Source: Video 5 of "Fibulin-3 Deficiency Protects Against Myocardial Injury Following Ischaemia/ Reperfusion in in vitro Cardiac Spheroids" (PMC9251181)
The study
The authors make 3D cardiac spheroids from heart cells of 1 to 5-day-old wild-type or fibulin-3 knockout mice (fibulin-3 is an extracellular matrix glycoprotein). They compare the two genotypes under control conditions and after simulated ischaemia/reperfusion (low, then restored, oxygen).

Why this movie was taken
It is one of four IonOptix recordings of spheroid contractility. It should show a fibulin-3 knockout spheroid, apparently an uninjured control, meant for comparison with a control wild-type spheroid in another movie. Only one spheroid is seen here. The file is a screen capture: unstained greyscale video of the spheroid above, a red and green trace from the video edge-detection software below, with coloured vertical and horizontal lines overlaid, and software controls around them. There is no fluorescent marker. The countdown runs from 970.2 to 944.8 s remaining (timeout 1000 s), about 25 s. No scale is given.

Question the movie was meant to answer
Does this spheroid show contractile activity, and if so, how often and by how much does its length change?

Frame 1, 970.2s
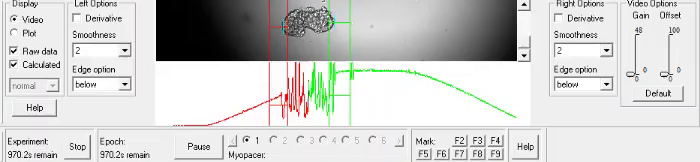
The spheroid is a small piece of rebuilt heart tissue: neonatal mouse cardiomyocytes, probably with the fibroblasts and endothelial cells of the source heart, held together by cadherin junctions and the matrix they secrete. In neonatal cardiomyocytes generally, an action potential opens L-type calcium channels, calcium entry triggers further release from a still-immature sarcoplasmic reticulum, and myosin pulls on actin until calcium is pumped away. Gap junctions pass the impulse between cells, so a well-coupled cluster shortens as one, often without external pacing. Cell adhesions and matrix carry that force to the spheroid's edge. This spheroid apparently lacks fibulin-3, a glycoprotein associated with elastic fibres and basement membranes, so the recording probes whether tissue built without it still beats, how often and how far.

At present the cells form one cohesive, elongated, slightly two-lobed aggregate with a knobbly outline, as if rounded cells or small clusters had joined without fully smoothing into a sphere. The jagged trace below is brightness along a line across the tissue, so its spikes reflect cell texture, not heartbeats. Contraction would appear as repeated inward movement of the tracked ends. One frame cannot show whether the spheroid is resting or mid-beat, nor whether it is being paced.

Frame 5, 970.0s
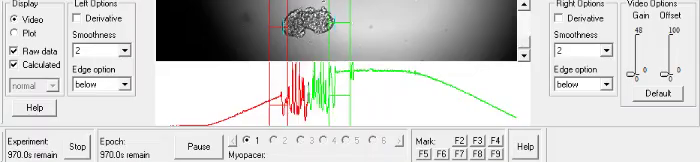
The spheroid flexes abruptly: its right-hand lobe swings sideways, toward the flank that carries the notch between the lobes, while the far end of the left-hand lobe barely moves. The lobe travels a little over 1% of the spheroid's length in less than 0.1 s, and its tissue also draws in slightly along the long axis. Brightness peaks in the trace below change height and place mainly because the moving lobe carries different cells across the scanned line. The medium keeps its smooth profile, so illumination did not simply change.

A shift this fast is far too quick for cell migration or matrix remodelling, which take minutes to hours. It probably belongs to a twitch, with calcium-triggered myosin pulling on actin and bending the tissue near the lobe junction through shared adhesions. Most of the motion runs across the long axis, so an end-to-end measurement would largely miss it. Without a return to the earlier state this is not yet a confirmed beat, gives no rate, and does not show whether the lobe is contracting or recoiling.

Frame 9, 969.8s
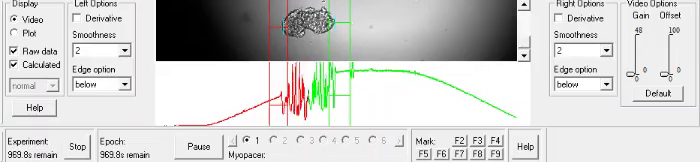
The right-hand lobe goes on swinging in the same direction, but much more slowly. It gains only about another half a percent of the spheroid's length by 969.8 s, while the left-hand lobe hardly moves and neither lobe turns back. The fast step is over and the tissue is approaching an extreme position.

A rapid move followed by slowing could be myocytes sustaining shortening against the elastic resistance of cells and matrix, or tissue settling back after a contraction that came before. The movie cannot separate these, because nothing in it reports calcium or force. The unequal travel of the two lobes makes drift or a roll of the whole aggregate less likely than bending near their junction. It may also mean that few myocytes in the left-hand lobe are active, or that this lobe is better anchored. Movement along the long axis is now negligible, and a rate needs the event to repeat.

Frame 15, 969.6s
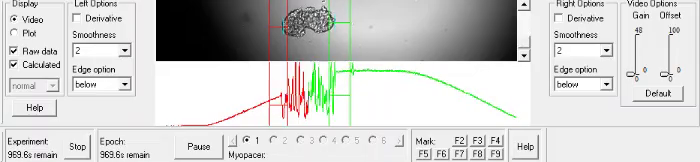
The spheroid completes its first visible out-and-back excursion. The right-hand lobe reaches its furthest point just after 969.8 s, then sweeps away from the notch in well under 0.2 s, and by 969.6 s the tissue is arranged much as it was at 970.2 s. As it sweeps back its tissue also moves outward along the long axis by about 1% of the spheroid's length. The left-hand lobe returns with it over a shorter distance, so both halves take part.

A quick departure, slower travel and quick return within about 0.4 s fits one mechanical cycle of beating heart tissue. An impulse passing through gap junctions may be engaging myocytes on both sides of the junction, or one active lobe may be tugging the other through adhesions and matrix. The reversal argues against drift or lasting displacement, and the unequal travel of the lobes argues against the whole aggregate simply rocking. One excursion does not show which sweep is contraction, and it gives no reliable rate.

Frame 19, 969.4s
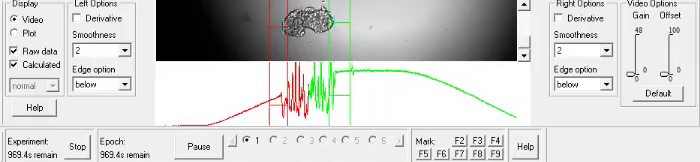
The right-hand lobe reaches the turning point of its swing and starts the next excursion. It first finishes moving away from the notch, then its cells draw in along the long axis by about 1% of the spheroid's length before much sideways travel has begun. The left-hand lobe also starts to move by 969.4 s, so the small rearrangement in the trace marks the join between two excursions. The same inward pull accompanied the first swing, roughly half a second earlier.

The short pause and fresh inward pull could be a new contraction starting, with calcium entering myocytes and cross-bridges attaching. They could equally be the first recoil after a contraction that drove the lobe away from the notch. Each out-and-back movement contains two quick shifts, so counting every shift as a beat would double the rate. A single interval is too little to give that rate. Shape change along the long axis is visible, but very small.

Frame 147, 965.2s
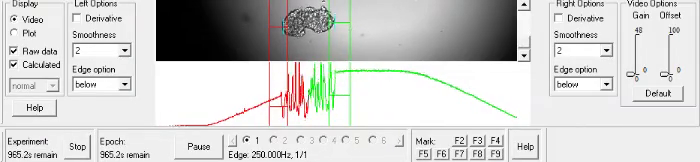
The spheroid beats throughout this interval: its right-hand lobe makes seven swings toward the notch between 969.4 and 965.2 s, about 0.6 s apart, or 1.6 per second. Near 965.7 s the lobe sets out again. It slows as it approaches its limit, then sweeps back and reaches its turning point by about 965.2 s, where the tissue is arranged much as it was at 969.4 s. The left-hand lobe moves with it every time, over only about a third of the distance.

Such repeated departure and return fits twitching, in which myosin shortens myocytes, then calcium clearance and elastic recoil of cells and matrix restore their positions. The tissue recovers its shape without lasting deformation, so drift or progressive focus change cannot explain the motion. The largest swings carry the lobe sideways by nearly 3% of the spheroid's length, whereas its movement along the long axis is nearer 1%. Contraction therefore appears mainly as bending near the lobe junction, perhaps because the left-hand end is better anchored. Some variation in timing may come from uneven screen capture.

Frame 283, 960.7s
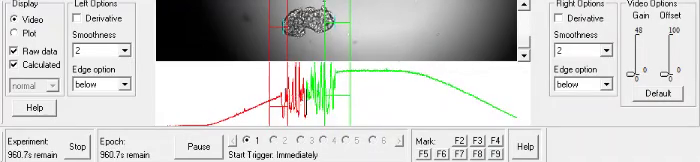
The spheroid keeps a steady beat, with seven more swings between 965.2 and 960.7 s at about 1.6 per second. In the last of these, its right-hand lobe is already displaced toward the notch at 961.2 s, moves on slowly for about 0.3 s, sweeps back quickly between about 960.9 and 960.8 s, and by 960.7 s lies close to its turning point, much as at 965.2 s.

Both lobes return together. The right-hand lobe turns through roughly 2° and the left-hand lobe through less than 1°, so the tissue bends near the junction and does not merely rock as one rigid piece. Tissue along the notched flank also shortens slightly more than the opposite flank as the lobe swings toward it. Coupled myocytes acting on that side could bend the spheroid, although one active lobe dragging the other remains possible.

The inner boundary of the software's right-hand search window shifts onto the tissue near 962.3 s, which is not a shortening. Motion along the long axis stays near 1% of length, and the spheroid keeps its overall shape.

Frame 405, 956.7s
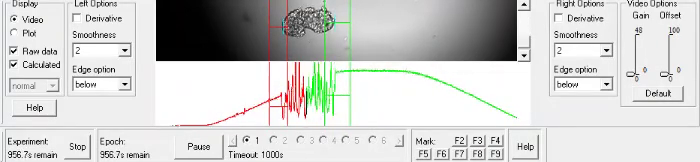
The spheroid continues to beat regularly, making seven swings between 960.7 and 956.7 s at about 1.6 per second. In the last one shown, its right-hand lobe is at its turning point away from the notch near 957.2 s and arranged almost exactly as at 960.7 s. It swings out by about 956.8 s and is still on its way back at 956.7 s. This cycle is therefore incomplete when the interval ends, and its full duration is nearer 0.6 s than 0.5 s.

The 960.7 s state is thus one extreme of a repeated cycle. Which extreme is contraction remains open: calling that state relaxation was too firm, because a short stay there could equally be the peak of a brief twitch. Short pauses within the swing, as near 957.0 s, include repeated screen captures and need not be plateaus of force.

The left-hand lobe moves in step over a shorter distance, as expected if electrically or mechanically coupled tissue bends near the junction. Nothing shows whether the rhythm is spontaneous or paced.

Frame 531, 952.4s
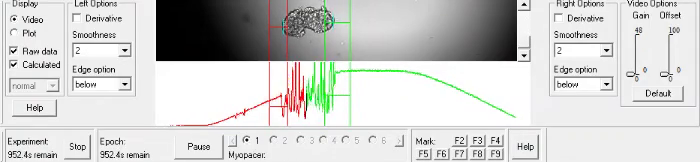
The spheroid makes seven more swings between 956.7 and 952.4 s, about 1.7 per second, with no visible loss of cohesion or lasting change in shape. In the last cycle its right-hand lobe turns near 953.0 s, swings toward the notch to a limit near 952.7 s, and sweeps back to its turning point by about 952.5 s. By 952.4 s the next swing is already starting, so the tissue does not quite match its resting side of the cycle.

That early departure explains why the right-hand lobe looks less well restored than the left-hand lobe: it travels about three times as far, so a small difference in phase shows more. It need not mean that the right-hand myocytes recover late.

Swinging toward the notch usually takes longer than the sweep away, which suggests different driving and recoil phases without showing which is contraction. The cycle here takes about 0.5 s, within a rhythm averaging 0.6 s. Axial movement stays near 1% of length. The software's pacer field shows no readable setting, leaving spontaneous and paced beating unresolved.

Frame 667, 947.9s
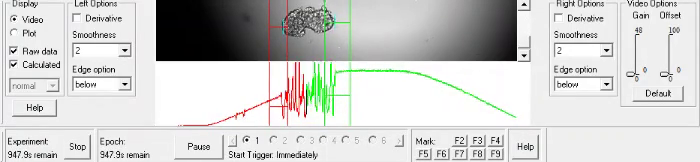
The spheroid beats on at about 1.7 per second, adding eight swings between 952.4 and 947.9 s with the same two-lobed form and no sign of stopping. In the last one the right-hand lobe leaves its turning point near 948.4 s, reaches its limit toward the notch at about 948.0 s, and has almost swept back by 947.9 s. Each full cycle averages just under 0.6 s.

The left-hand lobe moves out and recovers with it, but over only about a third of the distance. The right-hand lobe still looks slightly different because it is finishing its sweep, so this mismatch does not show that its myocytes relax late or vary from beat to beat.

The outward swing here is slower than the return. Across many cycles the same asymmetry is usual, but it could be slow contraction with quick recoil or a quick contraction with slow relaxation. Repeated bending near the junction fits coupled myocytes working against elastic cells and matrix. Movement along the long axis remains close to 1% of length, and pacing remains unresolved.

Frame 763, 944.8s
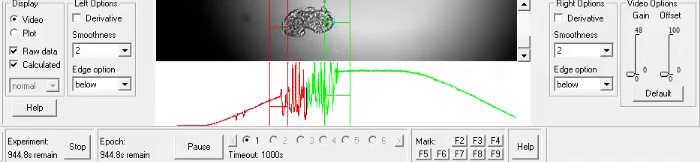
The spheroid is still beating as the recording ends, with six swings toward the notch starting between 947.9 and 944.8 s, about 1.7 per second. Its right-hand lobe approaches its limit by 945.2 s, sweeps back by about 945.0 s, and is moving out again at 944.8 s. The tissue near 945.0 s closely resembles that at 947.9 s because both lie on the same side of the cycle.

The left-hand lobe takes part in every swing and reaches its displaced position quickly, while the larger right-hand swing continues for longer. There is no sign that the outer right-hand end starts first, so motion gives no evidence of an impulse beginning there. Both lobes could be excited almost together, or one could pull the other through adhesions and matrix.

Calcium-driven twitches followed by elastic recoil best explain a sustained bending rhythm with unequal rotation of the lobes, although some out-of-plane tilt is possible. Axial movement is about 1% of length at most, while sideways movement is about 2%. Pacing is unresolved, and any effect of losing fibulin-3 requires the wild-type comparison.

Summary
The spheroid is rebuilt heart tissue. In such tissue generally, action potentials raise calcium, myosin shortens the myocytes, and gap junctions, adhesions and matrix spread impulse and force. Here it beats from the first 0.2 s to the end without a visible pause. In each cycle the right-hand lobe swings toward the notched flank, slows, then sweeps back, while the left-hand lobe moves in step over about a third of the distance. The first complete excursion runs from 970.2 to 969.6 s, and 43 outward swings start in the whole recording.

The changing brightness peaks arise largely because this swing carries different cells across the scanned line. The lobe turns through roughly 2° and its neighbour through less than 1°, so the tissue bends near the junction and does not simply rock as one rigid piece. It keeps its two-lobed form and repeatedly recovers its arrangement. Poor matches at 952.4 and 947.9 s are differences of beat phase, not incomplete recovery. The kymograph's tint change near 962 s is the software's right-hand line moving onto the tissue.

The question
The movie shows contractile activity. Mean spacing is 0.60 s, or 1.66 cycles per second, rising slightly from about 1.6 in the first ten seconds to 1.7 later. Each out-and-back swing is taken as one beat. Measured beat-to-beat variation (0.46–0.74 s) is partly uneven screen capture, so regularity cannot be judged finely.

Length change is answered only roughly. The right-hand lobe moves sideways by about 2% of the spheroid's length per beat, up to about 3%, but along the long axis by only about 1%. The left end barely moves. There is no scale or length trace. The software's right-hand edge mark flicks inward by about 4% of length in many beats, but the tip's outline is still visible outside it, so this is not true shortening. Which extreme is contraction remains open: the swing toward the notch shortens the tissue slightly along its axis, yet the sweep away is the faster leg.

In the wild-type control recording, one spheroid beats about once per second (24 clear beats in 25.5 s). The knockout spheroid is therefore faster in this pair. One spheroid of each type, with different shapes and no readable pacer setting, cannot show that fibulin-3 loss is the cause.

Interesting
1. The spheroid bends more than it shortens. The notched flank draws in slightly more than the opposite one as the lobe swings toward it, so unequal muscle on the two sides or anchorage of the left-hand lobe could turn contraction into a swing. Confidence is high for the swing and low for the cause. Tracking the whole outline at higher magnification, with sarcomere staining, a myosin inhibitor and a freed left end, would test it.

2. The left-hand lobe reaches its displaced position quickly while the right-hand lobe travels on for another 0.2–0.3 s. No lead by the outer right-hand end is visible. The left could contract briefly, or its travel could be limited by attachment. Any true delay between the lobes is too short for this recording. Confidence is low. Calcium or voltage imaging of both lobes, with connexin staining, could distinguish these.

3. The aggregate is still two-lobed, perhaps from incomplete fusion or compaction, yet both lobes share one rhythm. In other cardiac spheroids, fused myocyte aggregates showed synchronised action potentials within 7 hours (PMC5929561), so electrical coupling could precede full rounding here. Passive dragging is the alternative. Confidence is low, as one spheroid may be atypical. Following assembly daily in both genotypes, and cutting the junction to see whether the rhythms separate, would test it.

